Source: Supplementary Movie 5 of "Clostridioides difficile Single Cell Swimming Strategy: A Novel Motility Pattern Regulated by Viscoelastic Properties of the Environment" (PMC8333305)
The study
The authors film the gut bacterium C. difficile, which carries flagella around its body, in media with different physical properties, and track thousands of single cells with the software YSMR.

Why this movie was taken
It shows excerpts of the recordings behind one tracking experiment. Strain 630 Δerm was placed in solutions of the long-chain polymer K90 polyvinylpyrrolidone (PVP), which alters the viscoelasticity of the medium. The tested concentrations were 0.4, 0.8, 1.6, 3.2, 3.6 and 6.4% (w/v). The excerpts appear to be shown one after another in increasing concentration; the first is labelled 0.4%. Cells were sealed under a cover slip without oxygen and filmed at room temperature, 10x phase contrast, 30 frames per second, in inverted grey-scale. There is no fluorescent marker. Scale bar 20 µm. The clock at top right is probably in seconds and probably restarts with each excerpt, about 10.5 s long; this is inferred from the file length and printed times.

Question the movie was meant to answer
Does the movement of the bacteria depend on PVP concentration, and if so, how?

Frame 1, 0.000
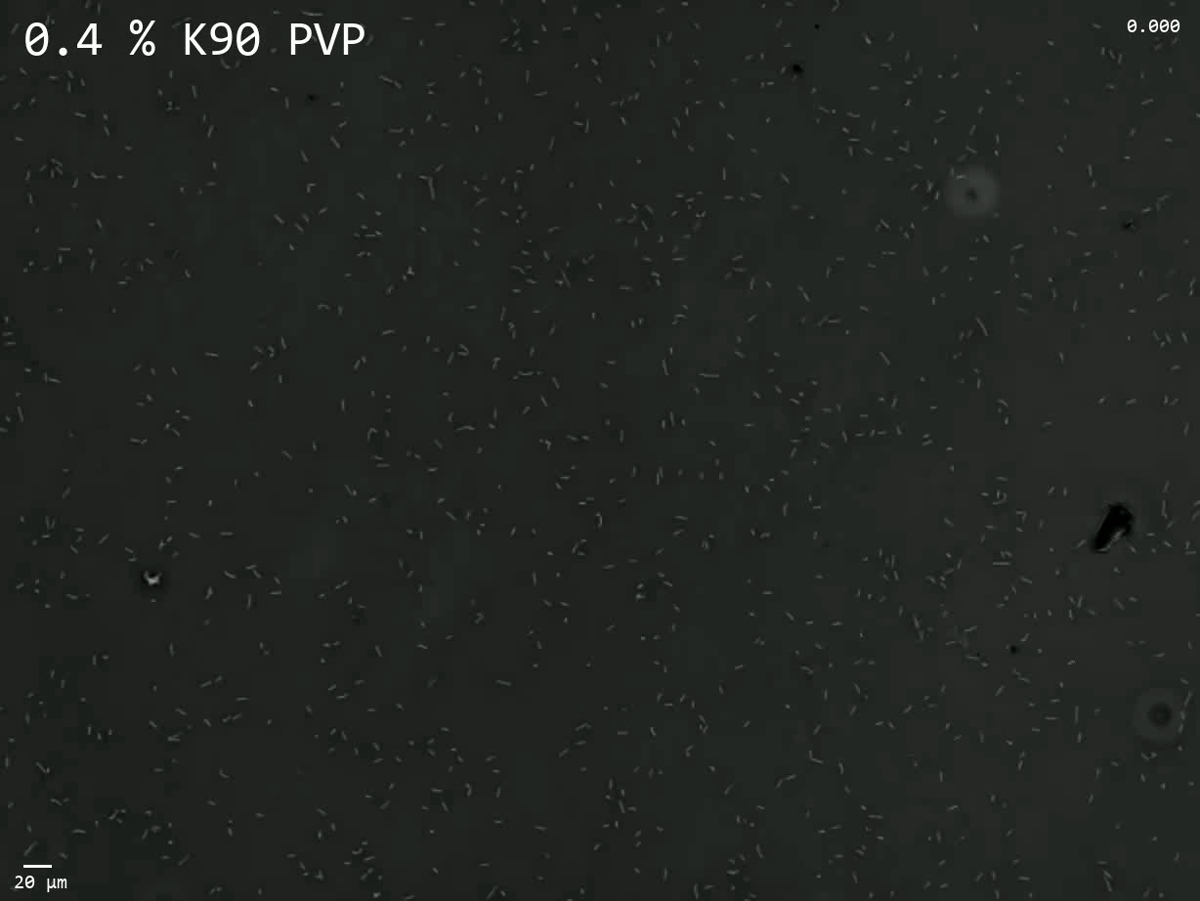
The system is a population of *C. difficile*, a strictly anaerobic gut rod that swims with flagella spread over its whole body. In other peritrichous bacteria, ion-driven rotary motors turn these helical filaments, which gather into a bundle behind the cell and push it forward while the body counter-rotates. At this scale drag dominates inertia, so a cell stops almost as soon as thrust stops, and the surrounding fluid largely sets how well rotation becomes progress. Long PVP chains thicken the medium and can make it elastic. That could simply add drag, or it could help the bundle form, steady the body or reduce slip. The concentration series asks which effect prevails in a bacterium that normally meets intestinal mucus, itself a polymer gel.

At 0.4% PVP, the lowest dose, hundreds of cells lie dispersed as separate short rods a few micrometres long, pointing in all directions with no obvious clumping or common alignment. The polymer has therefore not visibly aggregated them, and they can be followed individually. A few longer rods are probably cells nearing division or still-joined daughters. Flagella are too thin to resolve here, and one frame cannot tell swimmers from drifting or stuck cells; displacement in later frames must show that.

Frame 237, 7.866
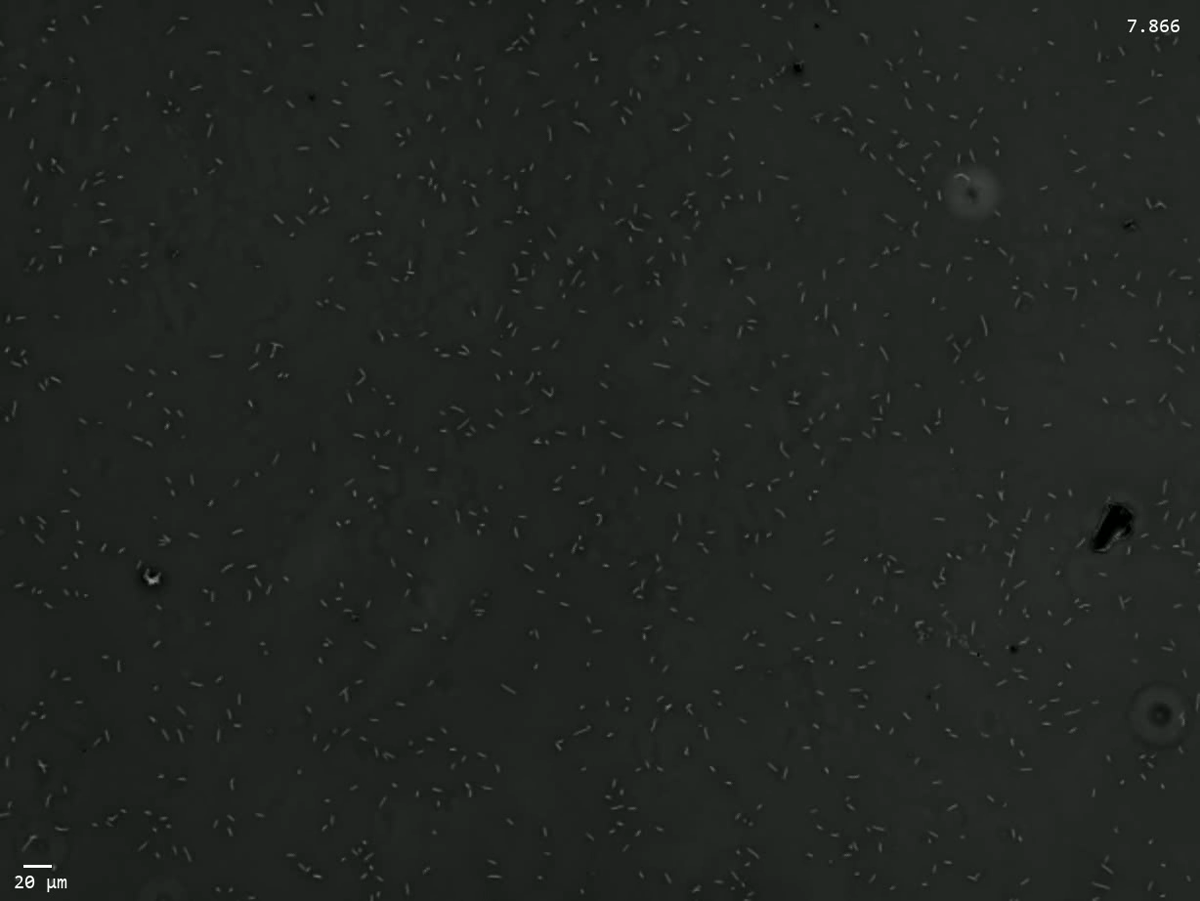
At 0.4% PVP, most cells are driven by their flagella but keep undoing their own progress: each rod slides about 2 µm along its own axis, then backs up. A reversal comes roughly every third of a second, at a stroke speed of about 8 µm/s, and the stroke direction slowly swings as the body turns. After nearly 8 s the typical cell lies only about 3 µm from where it started, so loose neighbour groups remain recognisable. Neighbours stroke out of step and along different axes, which rules out flow or vibration. About a fifth hardly move.

Heat would shift a rod this size a few tenths of a micrometre in one stroke, so motors are clearly turning. What fails is a steady direction. Perhaps filaments gather at both ends and take turns, or motors switch direction; some *E. coli* shuttle forward and backward in a similar way when their motors switch (PMC7522084). Flagella cannot be seen, so the choice is open. Free shuttling rather than loose attachment to the glass fits strokes made by whole bodies.

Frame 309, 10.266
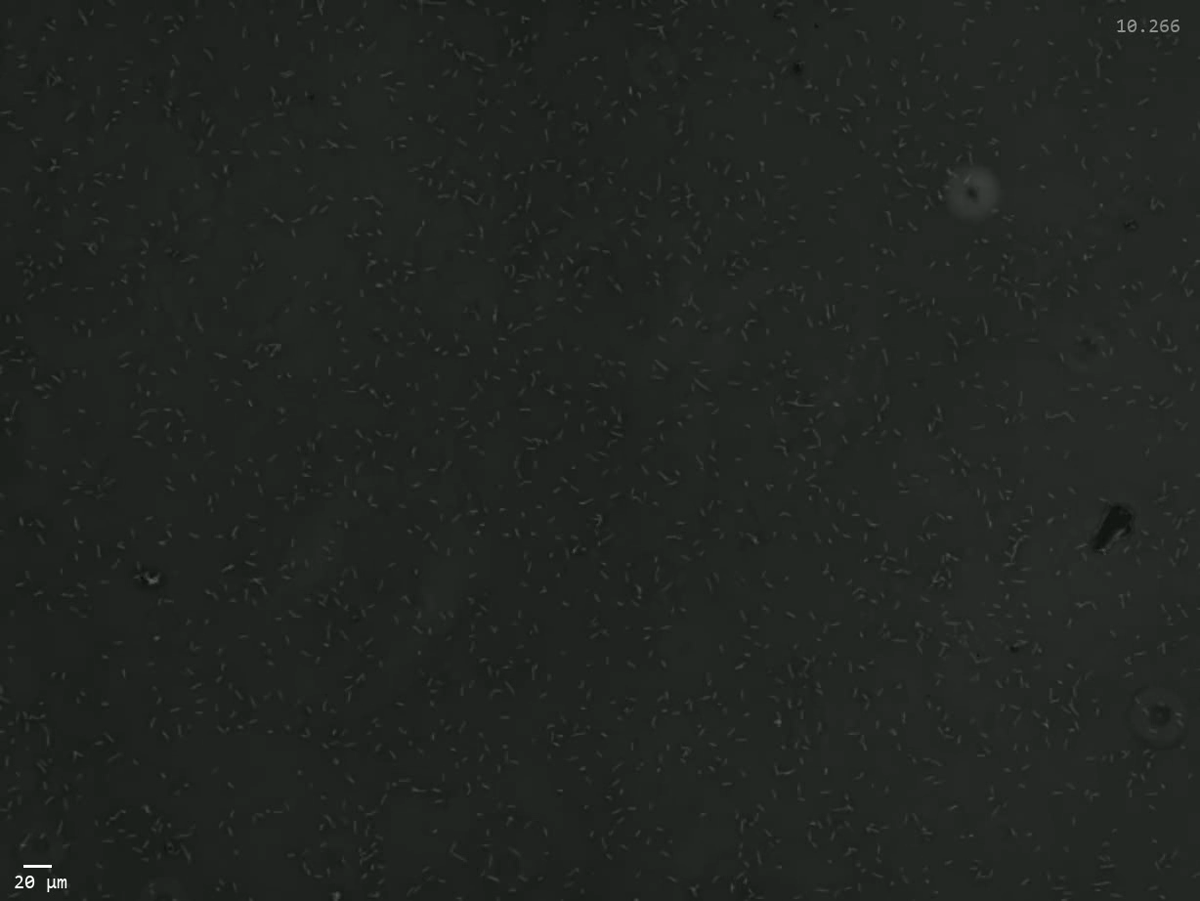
At 0.4% PVP, the cells go on shuttling along their own axes and make almost no headway. Strokes are still about 2 µm and still reverse about every third of a second, so the typical rod is only a micrometre or so from its earlier place after 2 s. The loose groups, including the rods around the debris, therefore persist until the excerpt begins to dissolve, just before 10.3 s. A swimmer making even 10 µm/s would have covered about 20 µm in those 2 s, and no such run occurs. Most motors are evidently working, because heat would not carry a rod that far so quickly; the thrust is simply reversed before it adds up. Whether this reflects motor switching or opposing groups of filaments cannot be told here. About a quarter of the cells barely move and may be idle or held.

The population has not suddenly multiplied at 10.266: the extra, fainter rods come from a cross-fade into the next recording, presumably 0.8% PVP. Cell density and orientation in this blended view therefore say nothing about the biology, and comparison must wait for the next excerpt alone.

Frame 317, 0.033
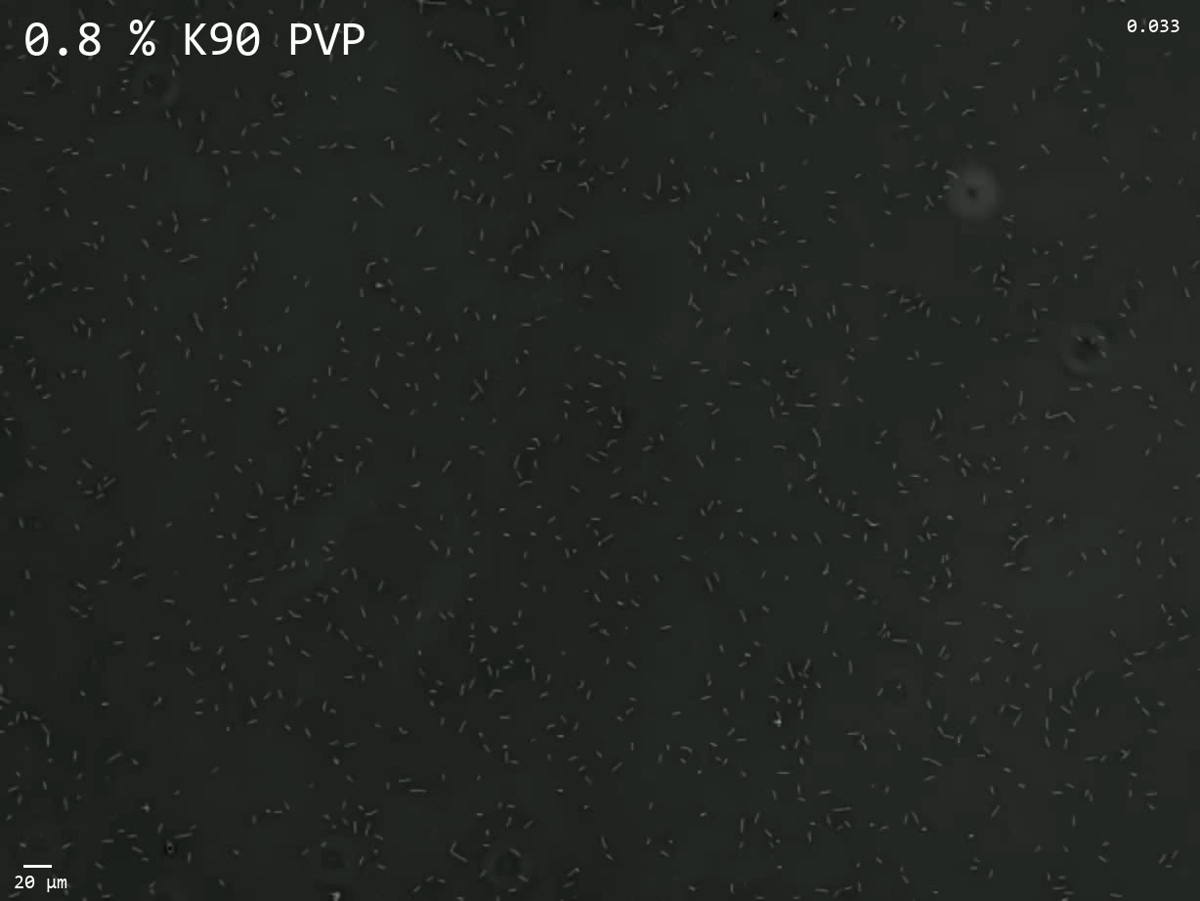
The population is now a fresh sample of the same strain in 0.8% PVP, so no cell carries over from the previous excerpt and the fainter extra rods were indeed the fade. Doubling the polymer has not clumped or aligned the bacteria: they remain hundreds of separate rods pointing every way. A few longer or kinked ones, including an angled chain, are probably daughters still joined after division.

What has changed is the medium. In other work, PVP of about this chain length begins to overlap near 0.5–0.6%, so here the chains probably start to interpenetrate, raising viscosity more steeply and perhaps adding some elasticity. That should damp thermal jostling. If flagella gain useful thrust, cells should start to travel persistently; if drag dominates, they should move even less than before. The clock has just restarted, so motility at this dose cannot yet be judged.

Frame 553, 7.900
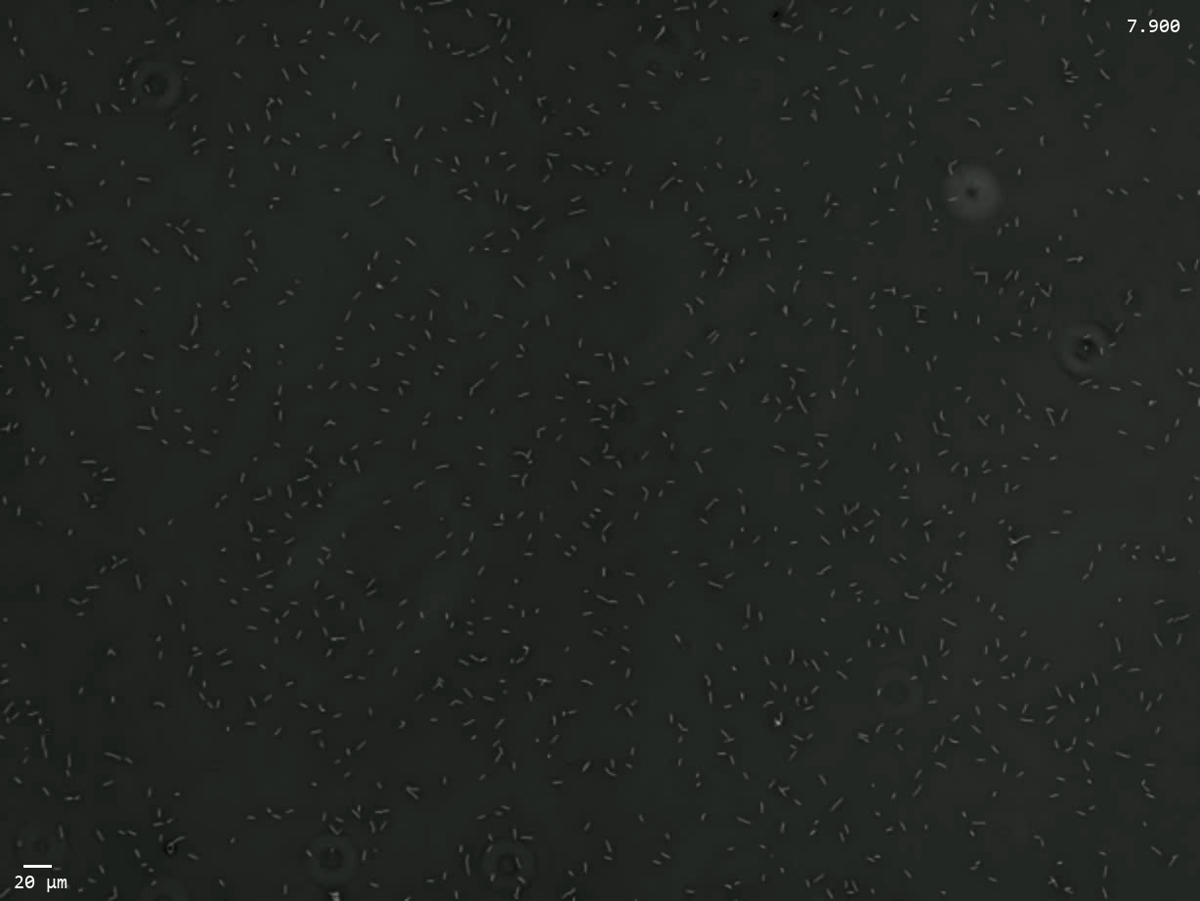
At 0.8% PVP, nearly every bacterium shuttles: it drives forward along its own axis by about 4 µm, then backs up, reversing roughly every half second. Each stroke is now close to a body length and runs at about 7 µm/s, so the cells cover more ground between reversals than at 0.4% without swimming faster within a stroke. As the body slowly turns, successive strokes fan out around one site. Over nearly 8 s the typical rod ends only about 5 µm away, which is why a small group and a long bent rod beside it seem to stay put. One or two cells in a hundred travel more than 20 µm.

The strokes far exceed thermal motion, follow each cell's own axis and are out of step with neighbours, so flow does not explain them. Almost no cells are held still. Thickening the medium therefore seems to delay reversal rather than strengthen thrust, perhaps because opposing filaments take longer to regroup or motors switch less often. The filaments are unseen, so this is a guess.

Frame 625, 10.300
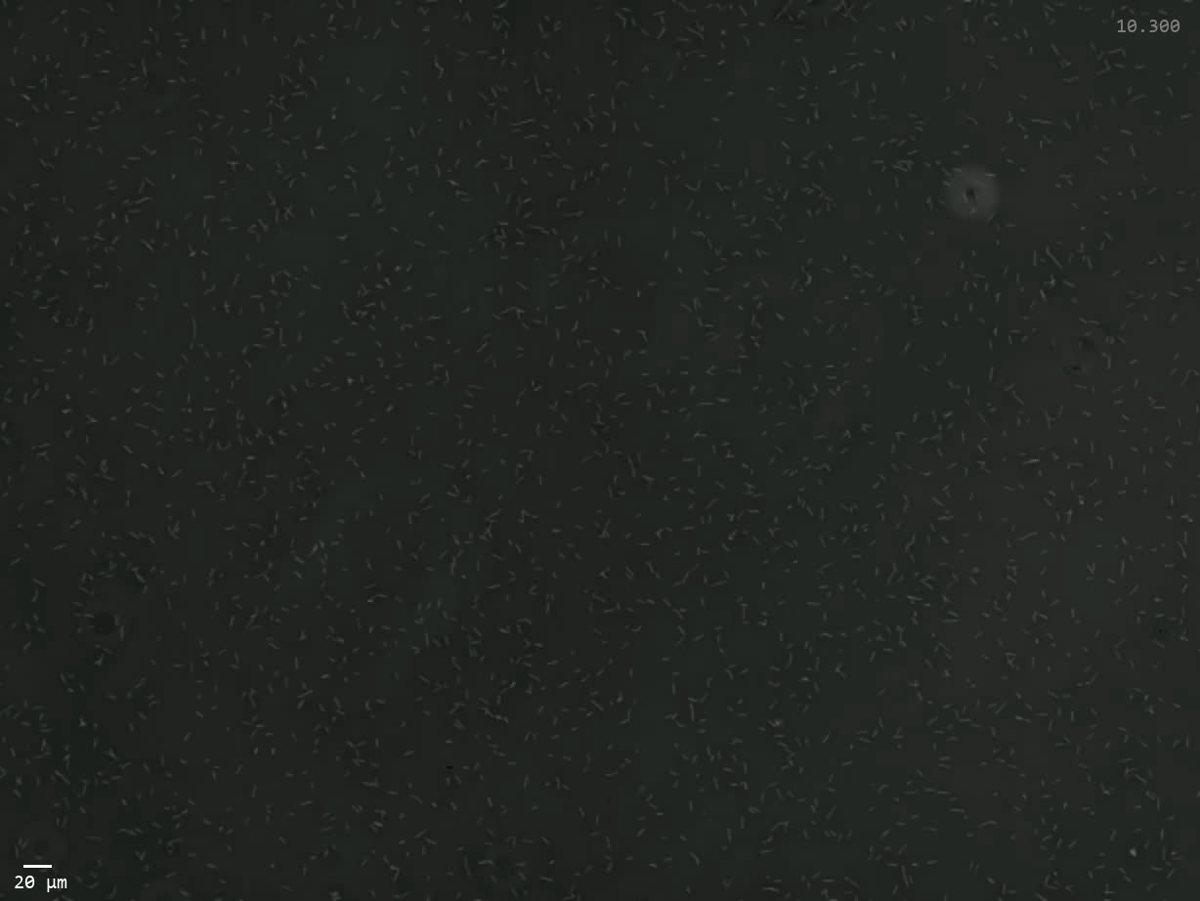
At 0.8% PVP, the bacteria keep shuttling in place, with the same reversal about every half second and strokes of 3-4 µm along the body axis. From 7.9 s until shortly before the fade, the long bent rod, the small cluster below it and a loose arc of neighbours keep their arrangement because forward and backward strokes nearly cancel: the typical cell ends less than 3 µm from where it was.

This is not thermal jostling. In a medium this thick, heat should move a rod under a micrometre in half a second, several times less than one stroke. Idle motors and attachment to the glass therefore cannot be the main reason for poor headway at this dose; only a few per cent of cells are still. The rhythm also persists without slowing to the end of the recording, so energy supply does not appear to limit it. What sets the reversal, motor switching or competition between groups of filaments, remains open.

The denser, fainter population at 10.3 s is a cross-fade with the next recording, presumably 1.6% PVP, not growth or a response to polymer.

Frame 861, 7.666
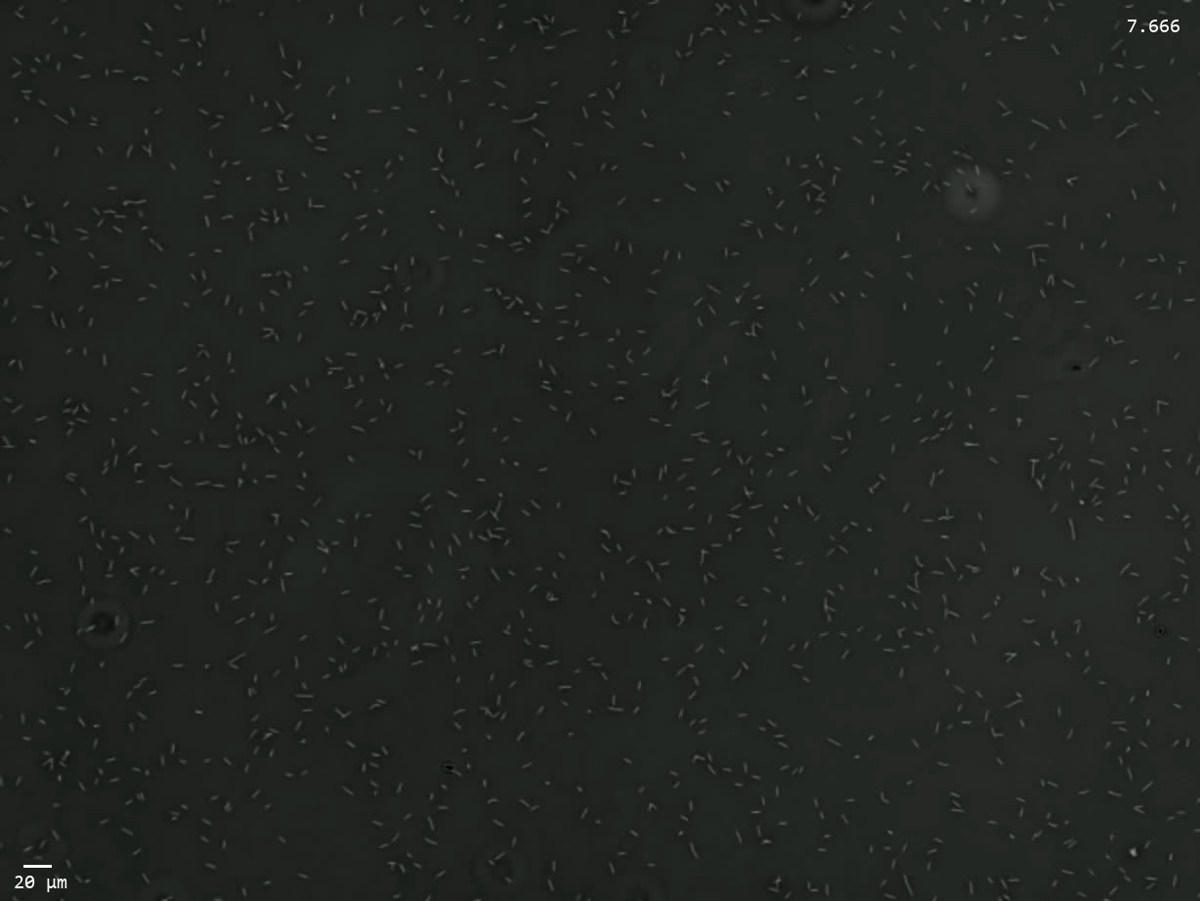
At 1.6% PVP, the bacteria split into a still fraction and a shuttling fraction. About 40% of the cells keep the same place and angle, including some fifty in the close-up. Thermal motion should have turned free rods noticeably over nearly 8 s, so these are probably stuck to the glass.

The others drive forward along their own axes by about 6 µm, roughly a body length, and then back up, reversing about once a second. Within a stroke they make some 6-7 µm/s, little different from the thinner solutions, so what has changed is how long a cell pushes before it turns back. Loose groups stay recognisable because most strokes are retraced, while angled pairs form and break up as neighbours pass. A few cells, about one in sixteen, escape this cycle and travel more than 20 µm in 8 s along straight or curved paths. Diffusion cannot do this, and the still neighbours exclude flow. More polymer therefore probably stabilises one pushing arrangement of the filaments for longer, though the filaments themselves are not seen.

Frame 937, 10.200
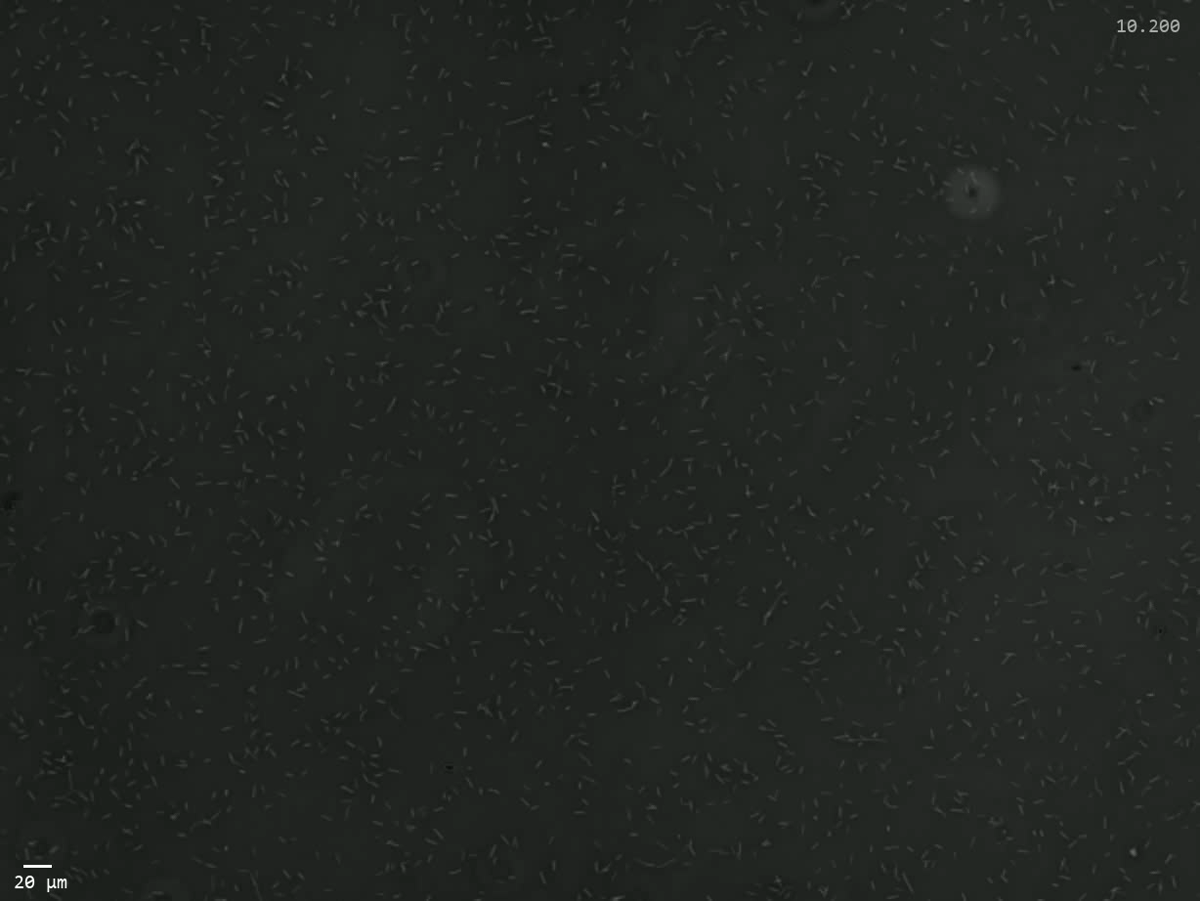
At 1.6% PVP, the population is still split into held and mobile rods, and the mobile ones continue to shuttle along their own axes. Around 40% keep the same place and angle for another 2 s, which strengthens the case that they are attached to the glass. Their neighbours slide forward several micrometres, back up after about a second and slowly change heading, so loose groups around the large debris persist although their members are constantly moving.

The strokes follow the body axis, which argues against cells pivoting on a tethered flagellum or pole as the main behaviour. A small minority, under a tenth, keep going in one direction at more than 5 µm/s until the excerpt fades, so sustained propulsion is possible at this dose but uncommon. Both patterns require working motors; they differ in whether thrust keeps its direction.

The crowding at 10.2 s is another cross-fade, presumably to 3.2% PVP, so crossed rods there are overlaid cells, not new contacts.

